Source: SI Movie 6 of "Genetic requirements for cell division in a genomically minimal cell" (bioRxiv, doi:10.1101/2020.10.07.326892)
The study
The authors film wall-less bacteria with synthetic, reduced genomes derived from Mycoplasma mycoides, and add or delete genes to ask which ones affect cell shape and division.

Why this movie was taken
It films strain JCVI-syn3A, which is the minimal strain JCVI-syn3.0 with 19 genes put back in genome segment 6. It is meant to be compared with similar movies of JCVI-syn1.0 (near wild type) and more reduced strains. Live cells are in a microfluidic chamber 3.0 µm deep, free to diffuse and sheltered from flow, supplied with fresh SP4 medium by diffusion from a deeper channel, at 37 °C under a 100x objective. One grey transmitted-light panel; the caption does not name the contrast method (phase contrast in the companion movies) and no fluorescent marker is shown. The chamber outline is visible. Printed clock 0.0 to 6.0 h; 25 frames, so about 15 min apart if evenly spaced. Scale bar 5 µm.

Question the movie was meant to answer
How do cells of this strain grow, and what sizes and shapes do they take over time without shear flow?

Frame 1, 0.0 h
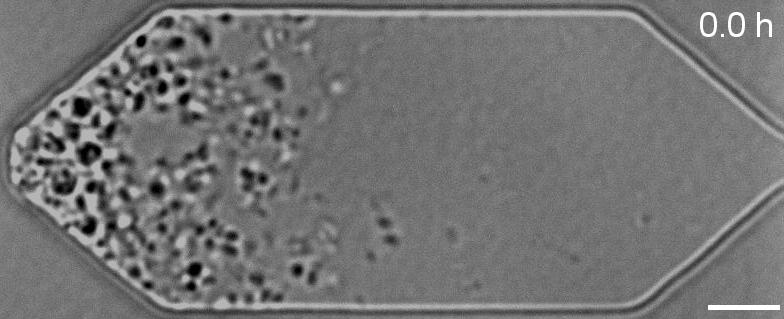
Each dark body here is a JCVI-syn3A cell, a wall-less bacterium bounded only by a lipid and protein membrane. With no peptidoglycan to impose a shape, its form depends on the balance between membrane area and volume and on proteins that bend or constrict the membrane. From other work, such cells ferment sugar for ATP and take lipids, nucleosides and amino acids from the rich medium; syn3A doubles in about two hours and forms spheres of about 0.4 µm, whereas syn3.0 makes filaments and vesicles [PMC6609329]. The 19 restored genes include the division genes ftsZ and sepF, plus several membrane proteins of unknown function. The experiment asks whether this set lets growth resolve into small, regular cells when no flow can pull them apart.

At the start, the population is already dense in the closed, tapered end, with only a few cells in the open medium beyond. Loading or earlier growth could explain this, but syn1.0 cells in the companion movie also gather at the closed end, so the chamber itself probably favours it. A cell-free patch about 5 µm long already lies within the crowd. Most cells are submicron, round or slightly oval, some paired or in short clusters; a still image cannot separate dividing cells from neighbours touching. A few bodies near the tip reach about 1.5–1.8 µm, some with paler centres: enlarged cells, vesicles or tight aggregates. Pale spots are probably cells out of focus in the 3 µm depth.

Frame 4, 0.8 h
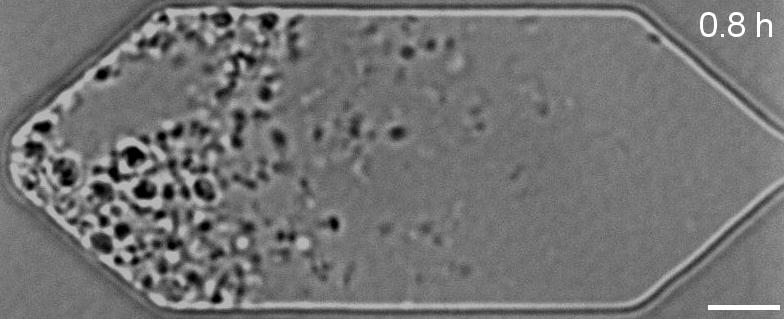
The cells are still mostly held at the closed end, but more now reach the open medium, with single cells, pairs and small groups scattered past mid-chamber. Less than one doubling time has passed, so this spread probably reflects diffusion as well as some growth. Cells change places too much between frames to follow a lineage, and I cannot point to a definite division.

The cell-free pocket near the tip lies against one sidewall and lengthens to about 10 µm, yet stays empty. Submicron cells diffusing freely should refill it within minutes, so the crowded cells may be loosely adherent, or something transparent, such as a large thin vesicle, excludes them. No boundary membrane is visible here, whereas the large vesicle in the companion RGD6 movie shows a thin outline, which argues against a vesicle without excluding it.

Several bodies of about 1.5–2 µm persist among mostly submicron cells, some with a dark crescent and pale interior. Cytoplasm could surround a vacuole or internal vesicle, but in the companion syn3.0 movie large bodies with paler, mottled centres are filled throughout with the cytoplasmic marker mCherry, so a pale centre alone does not show one. Size is thus still uneven in syn3A, despite the restored division genes.

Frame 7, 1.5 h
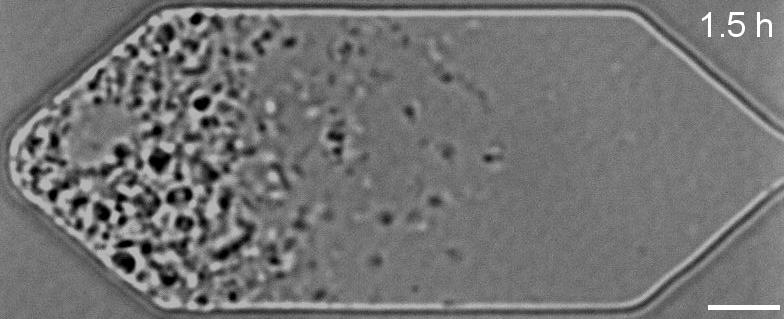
The syn3A cells in the closed end are mobile and packing more tightly. They fill the long empty pocket by 1.0 h, and a smaller, rounder clearing, about 4 µm across, is present by 1.5 h. This weakens my earlier idea that adhesion held the pocket open; shifting crowds, or a thin transparent vesicle drifting through the depth, fit better, though no bounding membrane is resolved. Growth probably contributes to the denser packing, but with cells moving in and out of focus I cannot separate it from redistribution.

Most cells remain submicron, yet round bodies of about 1.5 µm persist, and one ring-like body at 1.2 h reaches about 2 µm. A body with two dark ends and a pale middle could be a dividing cell, a vacuolated one or two touching neighbours. In the open medium, a faint string of small bodies may be a chain of incompletely separated cells. Single cells still scatter past mid-chamber, with no sustained advance.

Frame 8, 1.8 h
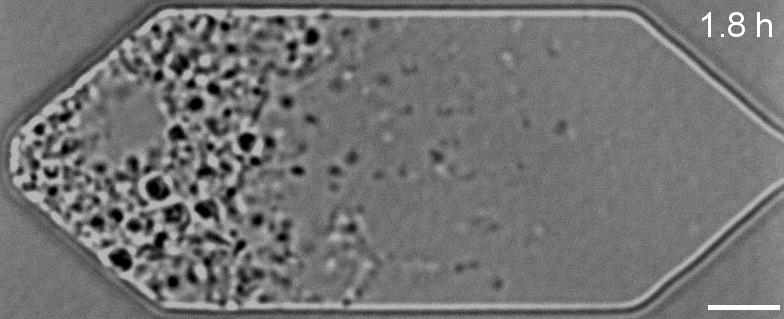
The syn3A population keeps rearranging without a clear step in growth: fifteen minutes is only about an eighth of a doubling time, so the slightly farther reach of the crowd along one sidewall is probably mostly diffusion. The clearing near the tip shifts and widens to about 5–6 µm, with a smooth interior. Its persistence among mobile cells could mean a thin, transparent object excludes them, but no membrane is resolved, and a vesicle of this size in the companion RGD6 movie shows a fine outline, so a gap in the crowd is at least as likely.

Size remains mixed. A body of about 1.5 µm against the sidewall stays nearly in place and keeps its size, so probably the same enlarged cell, held by the wall or its neighbours. Other large round bodies sit among submicron cells, one with a pale centre. A curved, rod-like body about 3 µm long at 1.5 h is no longer identifiable; it could have been a filament, a chain or aligned neighbours, so its loss is not evidence of division. Beyond the crowd, small bodies form a loose, bent string, possibly linked cells.

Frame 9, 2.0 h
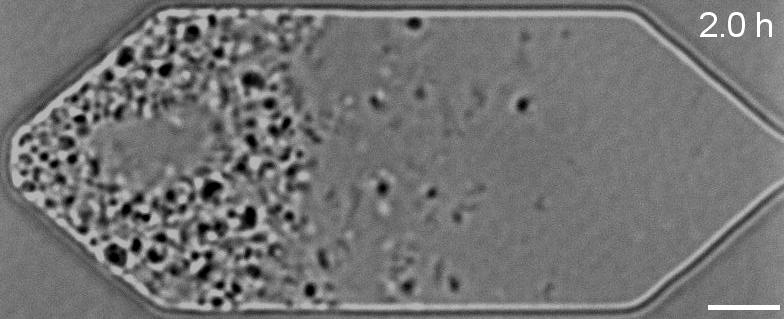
The syn3A cells remain gathered in a dense crowd rather than dispersing. They keep changing places around the clearing, which lengthens to about 8–9 µm, yet the crowd's front barely advances and looks sharper, with sparse cells beyond it. Free submicron cells should diffuse tens of micrometres in fifteen minutes, so diffusion alone, which I invoked earlier, is not enough. In the companion movie, syn1.0 cells gather at the closed end too: about 75–95% of a few dozen well-separated cells lie in that half during the first four hours. Retention therefore need not come from cells sticking together; a weak drift toward the closed end, perhaps medium seeping out through the chamber walls, is my guess. The gap is harder to explain: weak attraction between cells could let one open, and a transparent vesicle remains possible, but no membrane is visible.

About one expected doubling has now elapsed, and the crowd looks more densely packed, consistent with growth, though I cannot identify a division. Most cells stay submicron, with bean-shaped and crescent-like bodies of about 1.5 µm among them: bent or vacuolated cells, or touching pairs. The enlarged cell at the sidewall persists at similar size, with no sign of splitting.

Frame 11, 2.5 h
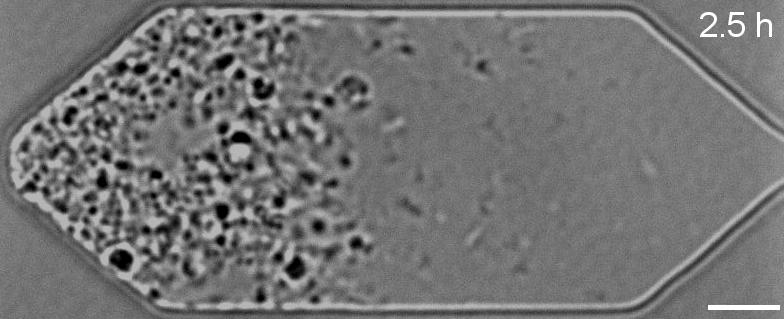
The syn3A crowd now closes in on its own gap while its outer edge loosens and spreads. The clearing stays wide at 2.2 h, then shrinks by 2.5 h to an irregular remnant of about 4–5 µm with blurred cells inside its margin. This favours a shifting gap in a mobile crowd over a large vesicle, although a vesicle could have collapsed or drifted. The front moves about 2–4 µm into open medium, as a looser fringe. Growth pressing cells outward probably contributes, but redistribution could do the same.

Enlarged forms remain. The sidewall cell, still about 1.5–1.6 µm, shows a pale centre at 2.2 h but is mostly dark at 2.5 h, through rotation, focus or a changing vacuole; it has not visibly split. Another body, about 2 µm long, pairs a dark cap with a half brighter than the surrounding medium. A medium-filled vacuole of that size should look about as grey as the medium, so a dark cell beside an out-of-focus neighbour is at least as likely. At the fringe, a ring of about 2 µm could be a vesicle or a cell cluster. Most cells remain submicron.

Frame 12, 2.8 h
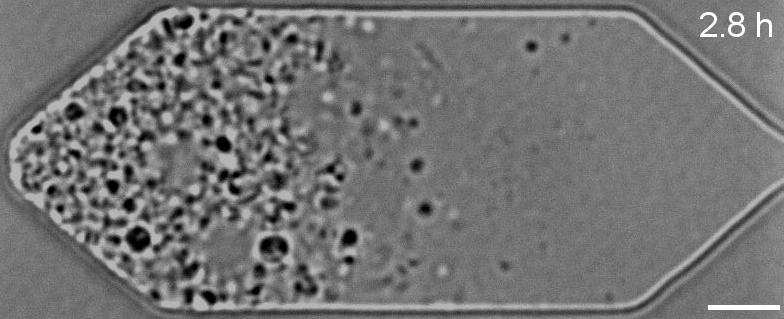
The syn3A crowd becomes denser inside without pushing its edge outward: submicron cells almost fill the old clearing, now about 3 µm across, while the looser fringe draws back slightly and more single cells appear beyond it. A second small gap opens beside a large cell, so gaps can both close and form, further supporting shifting spaces in a mobile crowd. Growth probably adds to the packing, but recruitment from the fringe could explain it too.

The enlarged cell at the sidewall is probably the one now about 2 µm inward, unsplit; if so, the wall was not firmly holding it. It now measures about 1.7 µm against about 1.5 µm an hour earlier, so it may be growing, though focus could account for this. The other large cell, about 2 µm across, has a dark crescent around a paler region within one rim, from an internal vesicle, uneven cytoplasm or focus. The earlier half-bright body may instead have been a dark cell beside an out-of-focus neighbour, since a similarly placed dark oval now has a separate bright patch next to it. I still cannot identify a division.

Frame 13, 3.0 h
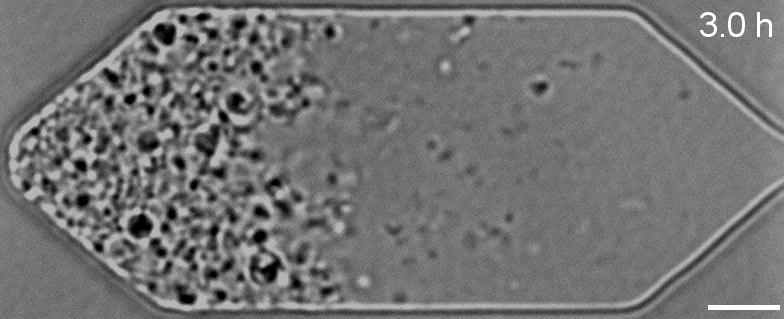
The syn3A cells close both gaps inside the crowd within one interval, and submicron cells now occupy those spaces. This further weakens the large-vesicle idea, since two transparent objects would have had to leave together. The crowd meanwhile opens a bay along its outer edge at mid-width and its front draws back about 1–2 µm overall, so cells are mostly redistributing, perhaps into the closing gaps. An eighth of a doubling adds too little growth to tell apart.

More enlarged bodies are now distinct. The former sidewall cell is still about 1.7 µm wide and unsplit. The vacuolated-looking one nearby has moved about 1.5 µm, and its pale interior is now brighter and its dark part more irregular, through rotation, focus or a changing vacuole. A second crescent-like body of about 2 µm and a notched, heart-shaped one of similar size appear deeper in. The notch could be an uneven constriction, a deformed wall-less cell or two cells touching. These bodies probably came into focus rather than growing in fifteen minutes.

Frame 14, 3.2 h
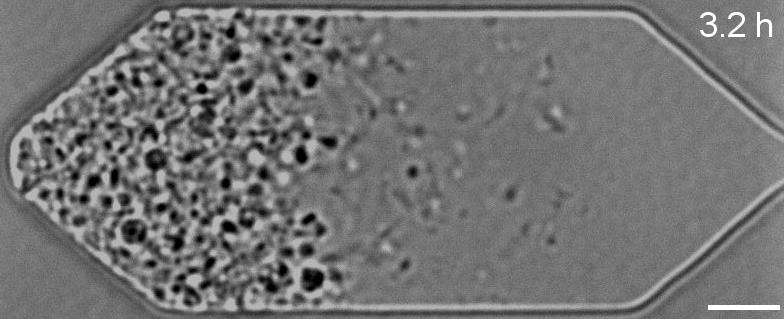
The syn3A crowd evens out: submicron cells partly fill the bay in its outer edge, and the front becomes denser and sharper at mid-width, with little advance along the sidewalls. Beyond it, more faint, blurred cells occupy the open medium, so some cells are escaping or drifting through other depths while most stay together. This fits a crowd held only loosely at the closed end, with exchange at its edge; the added growth expected in fifteen minutes is too small to separate.

Enlarged cells still do not resolve into small ones. The former sidewall cell has barely moved and is still about 1.7 µm wide, but now shows a paler, mottled centre. A deeper round body, about 1.5 µm, probably shifted just over 1 µm and now has a ring-like rim, through focus, rotation or a vacuole. The vacuolated-looking cell may be the mostly dark one now about 3 µm nearer the front, though that match is uncertain. The heart-shaped body is no longer identifiable, which cannot be read as division.

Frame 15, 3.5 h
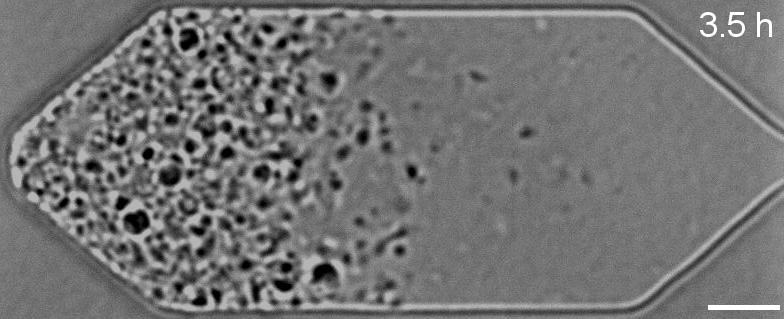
The syn3A crowd loosens at its outer edge. In-focus cells, singly and in short strings, spread about 4–5 µm beyond the former front and partly surround a sparse patch at mid-width. Fewer blurred cells remain farther out. This resembles the loosening at 2.5 h: loosely held cells redistributing, with growth since the start probably adding pressure but not separable over fifteen minutes.

Enlarged cells persist unsplit. The former sidewall cell moves less than 1 µm and turns mostly dark again, so its paler centre was probably focus or rotation. A freely diffusing body of this size should travel tens of micrometres in fifteen minutes, so its neighbours must be caging it. The deeper round cell shifts about 1.5 µm at similar size. Near the front, the large dark cell now shows a dark cap over a paler part, making its match to the vacuolated-looking cell more likely: cytoplasm pushed aside by an internal vesicle is possible, but so is one cell overlapping a paler one at another depth. A lobed body about 1.7 µm wide by the opposite sidewall and a small pale-centred ring add to the mixed forms, but neither shows a division.

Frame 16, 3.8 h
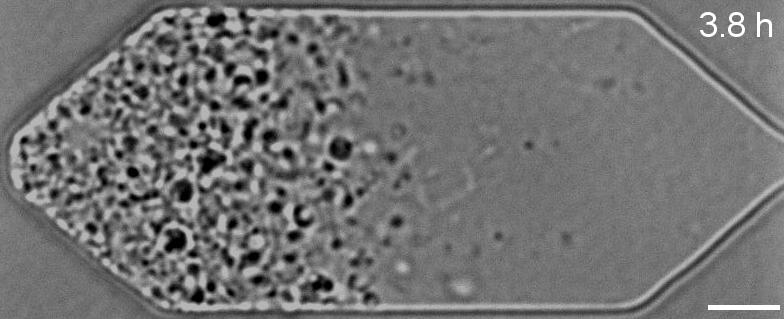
The syn3A crowd pulls back together: the loose strings ahead of the front mostly disappear, while denser packing moves forward about 1–2 µm at mid-width, filling part of the sparse patch, and the front retreats along the nearer sidewall. This alternation of loosening and compaction again fits mobile, loosely held cells, with growth probably adding to the packing.

Enlarged cells persist. The former sidewall cell is probably the body now about 3 µm away, similar in size but with an uneven notch. That could be membrane bending, off-centre constriction, a vacuole or a touching cell, and no daughters have separated. The deeper round cell moves about 1.3 µm, with one side paler. A crescent around a bright interior may be the vacuolated-looking cell, though smaller and about 4 µm from its last place. A dark round cell of about 1.7 µm now sits at the front, its origin uncertain.

A beaded row about 2 µm long may be an unseparated chain. Beyond the crowd, faint thin lines enclose an area about 4 µm across that is as grey as the medium, perhaps membrane filaments or an emptied vesicle; the large vesicle in the companion RGD6 movie looks similar.

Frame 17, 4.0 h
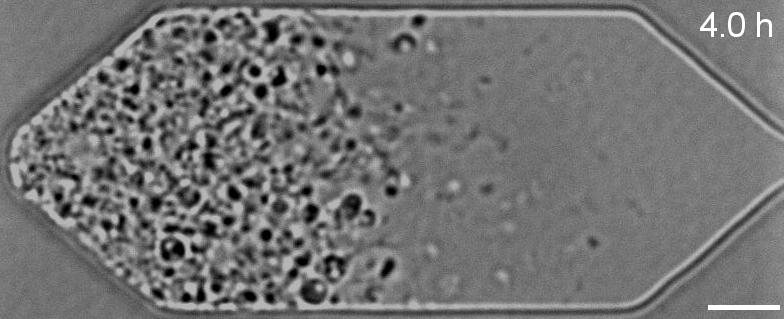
The syn3A crowd keeps expanding while losing cells at its edge: the front gains about 1–2 µm at mid-width and along the nearer sidewall, and more cells, many blurred, scatter through the medium ahead. The exchange again fits a loosely held crowd. About two expected doublings have passed, and the densely packed area has roughly doubled while the front has moved some 7–10 µm since the start. That is less than two doublings alone would give, but new cells also add to packing through the depth or escape, and growth may be slower here.

Enlarged cells are more conspicuous. The former sidewall cell moves less than 1 µm, stays unsplit, and its notch gives way to a paler, mottled centre, weakening off-centre constriction. The deeper round cell also shows a paler centre. The dark front cell is probably the one about 4 µm away, now beside a smaller body: a bud or a neighbour. Another, about 2 µm wide, lies by the sidewall.

A curved body nearly 3 µm long could be a filament or aligned cells. A faint outline about 3–4 µm across surrounds a dark oval at the fringe, perhaps a thin vesicle; its link to the earlier thin lines is uncertain.

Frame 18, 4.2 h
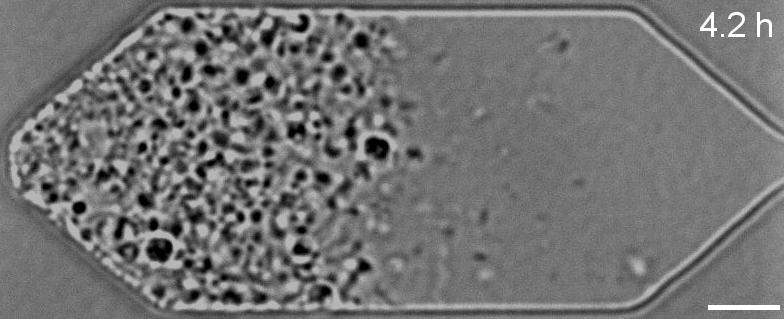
The syn3A crowd compacts unevenly: packed cells advance about 2–3 µm along the sidewall opposite the former sidewall cell, while the front holds at mid-width and slips back about 1 µm on the other side, and blurred cells just ahead thin out. Such local shifts suit mobile cells rejoining a loosely held edge, with two expected doublings of growth perhaps pushing the crowd outward, but one interval cannot separate these.

The former sidewall cell moves about 1 µm, stays unsplit at about 1.7–1.8 µm, and its pale centre turns mostly dark and lumpy. The slight difference in width could be focus, so growth is not established. A lobed dark body of similar size now sits at the front; it may be the earlier front cell, about 4–5 µm away, but could be a tight cluster. Its lobes do not show separating daughters. The thin outline around a dark oval is gone, so that possible vesicle remains unconfirmed. Most cells are still submicron, with a crescent-shaped one near the opposite sidewall.

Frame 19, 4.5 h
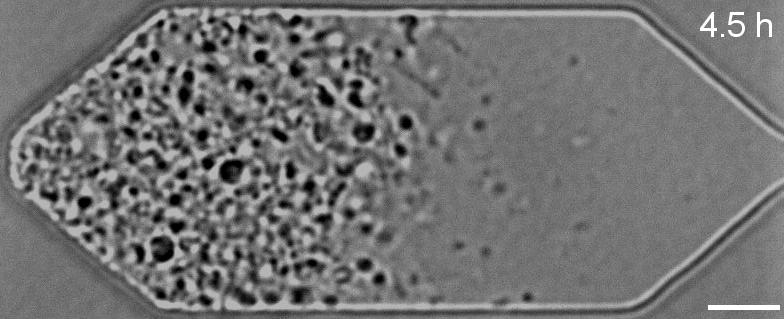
The syn3A cells show more varied shapes this interval, while the crowd's outer edge advances by only about 1 µm along its whole width. Near the front, several dark bodies are oblong, about 1.3–1.7 µm long. One shares a halo with a smaller round neighbour, as an unequal division or a touching pair would. These could be cells elongating before division, but they could also have rotated or drifted into focus.

Large cells persist. The former sidewall cell barely moves and stays unsplit at about 1.7–1.8 µm, now rounder with a mottled, paler interior. The lobed front body may be the smoother, pale-centred cell about 1.5 µm away. However, a cell nearer its size, with a dark crescent around a paler centre, now lies about 10 µm deeper in the crowd, so the match is unsure and no split can be inferred.

Beyond the crowd, a thin straight strand about 3 µm long and a curved body about 2 µm long by the sidewall suggest filaments or linked cells. Small cells also scatter farther along the opposite wall, consistent with continued escape.

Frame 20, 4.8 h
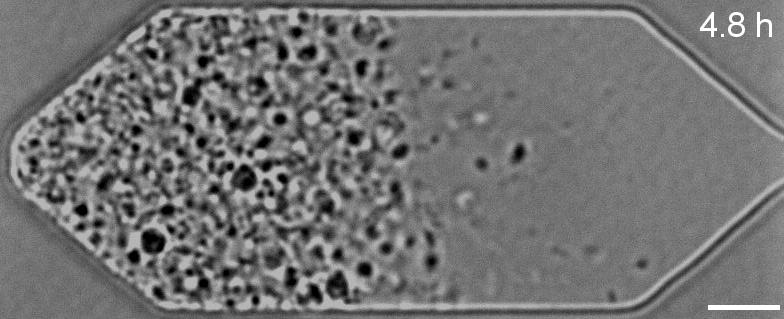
The syn3A crowd keeps its enlarged cells among submicron ones, and they still do not resolve into smaller cells. The former sidewall cell moves less than 1 µm, stays unsplit at about 1.7 µm and turns mostly dark and lumpy. The deeper crescent-like cell shifts about 1 µm, and its single pale centre becomes a grey interior with separate dark patches. Cytoplasm may be unevenly distributed around internal vesicles, or the same cell may simply be seen after rotation or at another focus. Several small round cells now surround it, one touching its rim. They could be buds or shed cells, but similar neighbours were already nearby, so this is not evidence of division.

A third large, lobed body, nearly 2 µm long, appears by the sidewall nearer the front, too quickly to be growth alone. The front advances about 3 µm along that sidewall and hardly elsewhere. Its thin strand and curved body are gone, while one oblong and one round cell now lie in focus several micrometres beyond, consistent with continued escape from a loosely held crowd.

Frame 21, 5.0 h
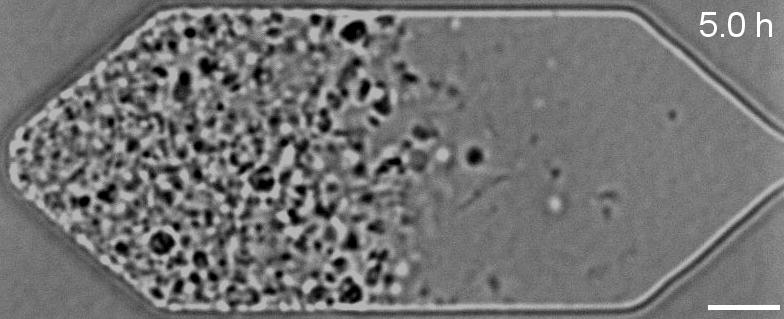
The syn3A cells keep mixing around their enlarged members, and none of these visibly divides. The deeper crescent-like cell moves about 1 µm, and its interior now shows a large dark mass and a separate dark band across a pale gap. Cytoplasm displaced by an internal vesicle, then rotated, could look like this, as could two cells pressed together; a septum is less likely because the rim stays round. The small cells that surrounded it have mostly moved away or out of focus, which favours passing neighbours over attached buds. The former sidewall cell and the lobed one near the front each move 1 µm or less and stay unsplit, the former again with a paler, patchy interior.

Another dark body, nearly 2 µm wide, appears by the opposite sidewall, probably by drifting into focus. The crowd draws back about 2 µm along the sidewall nearest the former sidewall cell while gaining 1–2 µm elsewhere, so it is reshaping rather than shrinking. Ahead lie a round cell just over 1 µm wide and a faint, thin strand about 3–4 µm long, possibly a filament or linked cells.

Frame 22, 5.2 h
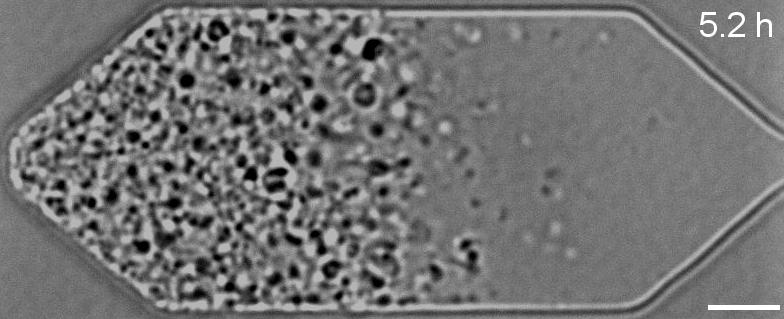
The syn3A cells loosen again at the crowd's edge, and their large members remain diverse in form. The deeper cell moves about 1 µm and now shows two nearly equal dark bands across a pale gap, joined by a thin rim on one side. An internal vesicle pressing cytoplasm to opposite sides still fits best, but the more even halves make my dismissal of division too firm: a late constriction or two adjoining cells is possible, with no separation seen.

A round body about 1.7 µm wide, with a thin dark rim and grey centre, now lies near the front, probably a vacuolated cell or vesicle that drifted into focus. The dark cell by the opposite sidewall moves about 2 µm and stays unsplit. The former sidewall cell cannot be followed confidently; a smaller dark body nearby does not prove it divided.

More cells scatter beyond the crowd, including a curved body about 2 µm long, possibly linked cells. The thin strand is gone.

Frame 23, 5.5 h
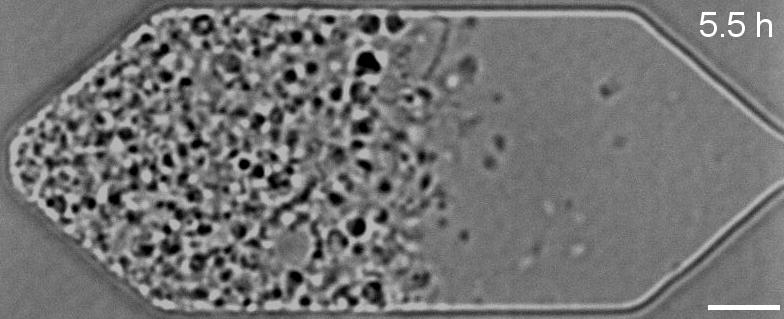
The syn3A population now shows a thin, gently curved line about 3 µm long at the crowd's front, running outward beside the sidewall. It does not close around anything, so a filament, like the fine ones at the front of the syn3.0 crowd in the companion movie, fits better than the rim of a thin vesicle, although part of a vesicle edge cannot be excluded. A darker, curved body about 3–4 µm long also lies inside the crowd and could be a filament or aligned cells. Deeper in, a smooth, round pale area about 2.5 µm across excludes cells; this could be a vesicle or only a gap.

The two-banded cell is no longer recognizable. A loose cluster of smaller dark bodies lies near its last place, but without intermediate frames this could be neighbours that moved in, not division products. The dark cell near the sidewall moves about 1 µm, stays nearly 2 µm wide and gains a small lower lobe, a bud or touching neighbour. The thin-rimmed round body nearby is probably the one now showing an uneven crescent.

The crowd compacts at mid-width, while its outlying curved body disappears.

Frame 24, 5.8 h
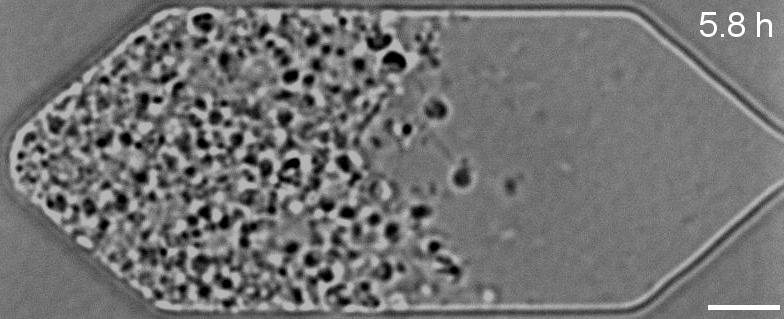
The syn3A cell by the sidewall takes on a capped form: about 2 µm from its last place, the probable match is a smooth dark cap over a paler underside, and its small lower lobe is gone. Rotation of a cell whose cytoplasm is pushed aside by an internal vesicle could explain this, as could overlap with a paler neighbour; either makes a stable bud less likely. A similar crescent-like cell now lies beside it. Deeper in, a body about 1.7 µm across has dark bands around a bright middle near where the two-banded cell was lost; it may be that cell back in focus, which would weaken any idea that it split into the earlier cluster.

The crowd opens a bay at mid-width while two round cells of about 1.5 µm lie beyond it, so large cells also escape. One of them carries a much smaller body at its edge, a bud or a touching cell. A straight body 2–3 µm long at the edge could be a filament or linked cells. The fine line by the sidewall is gone and cells encroach on the round pale area, so no vesicle is confirmed.

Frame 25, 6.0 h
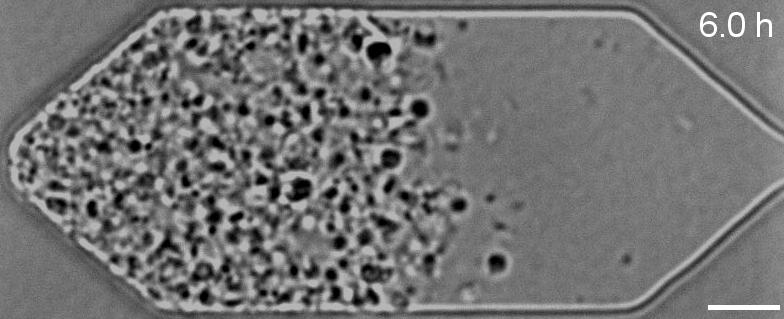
The syn3A crowd closes its mid-width bay, with packed cells advancing about 1–3 µm there, while a few cells, including a round one about 1.4 µm wide, remain outside. The two round cells ahead of the front may be those now in focus at its edge, but the matches are uncertain.

The capped cell by the sidewall moves just over 1 µm and stays about 1.7 µm wide, its dark cap now trailing a paler lobe, which fits a turning vacuolated cell or a cell lying over a paler neighbour. The banded body is probably the one about 1.4 µm away, now mostly dark with a narrow pale slit and a notched side. It still looks like one cell, so my division reading at 5.2 h loses support. The straight edge body is gone.

Over six hours, roughly three expected doublings, the densely packed area grew about 2.5-fold and the dark bodies I can resolve about doubled; both undercount, because cells overlap in depth and some escape. Most cells stay submicron, which suggests division keeps pace with growth in many, though I never saw one complete. In the companion syn1.0 movie I find no round bodies above about 1.5 µm, so the persistent enlarged cells suggest size control in syn3A remains less even than near wild type without shear.

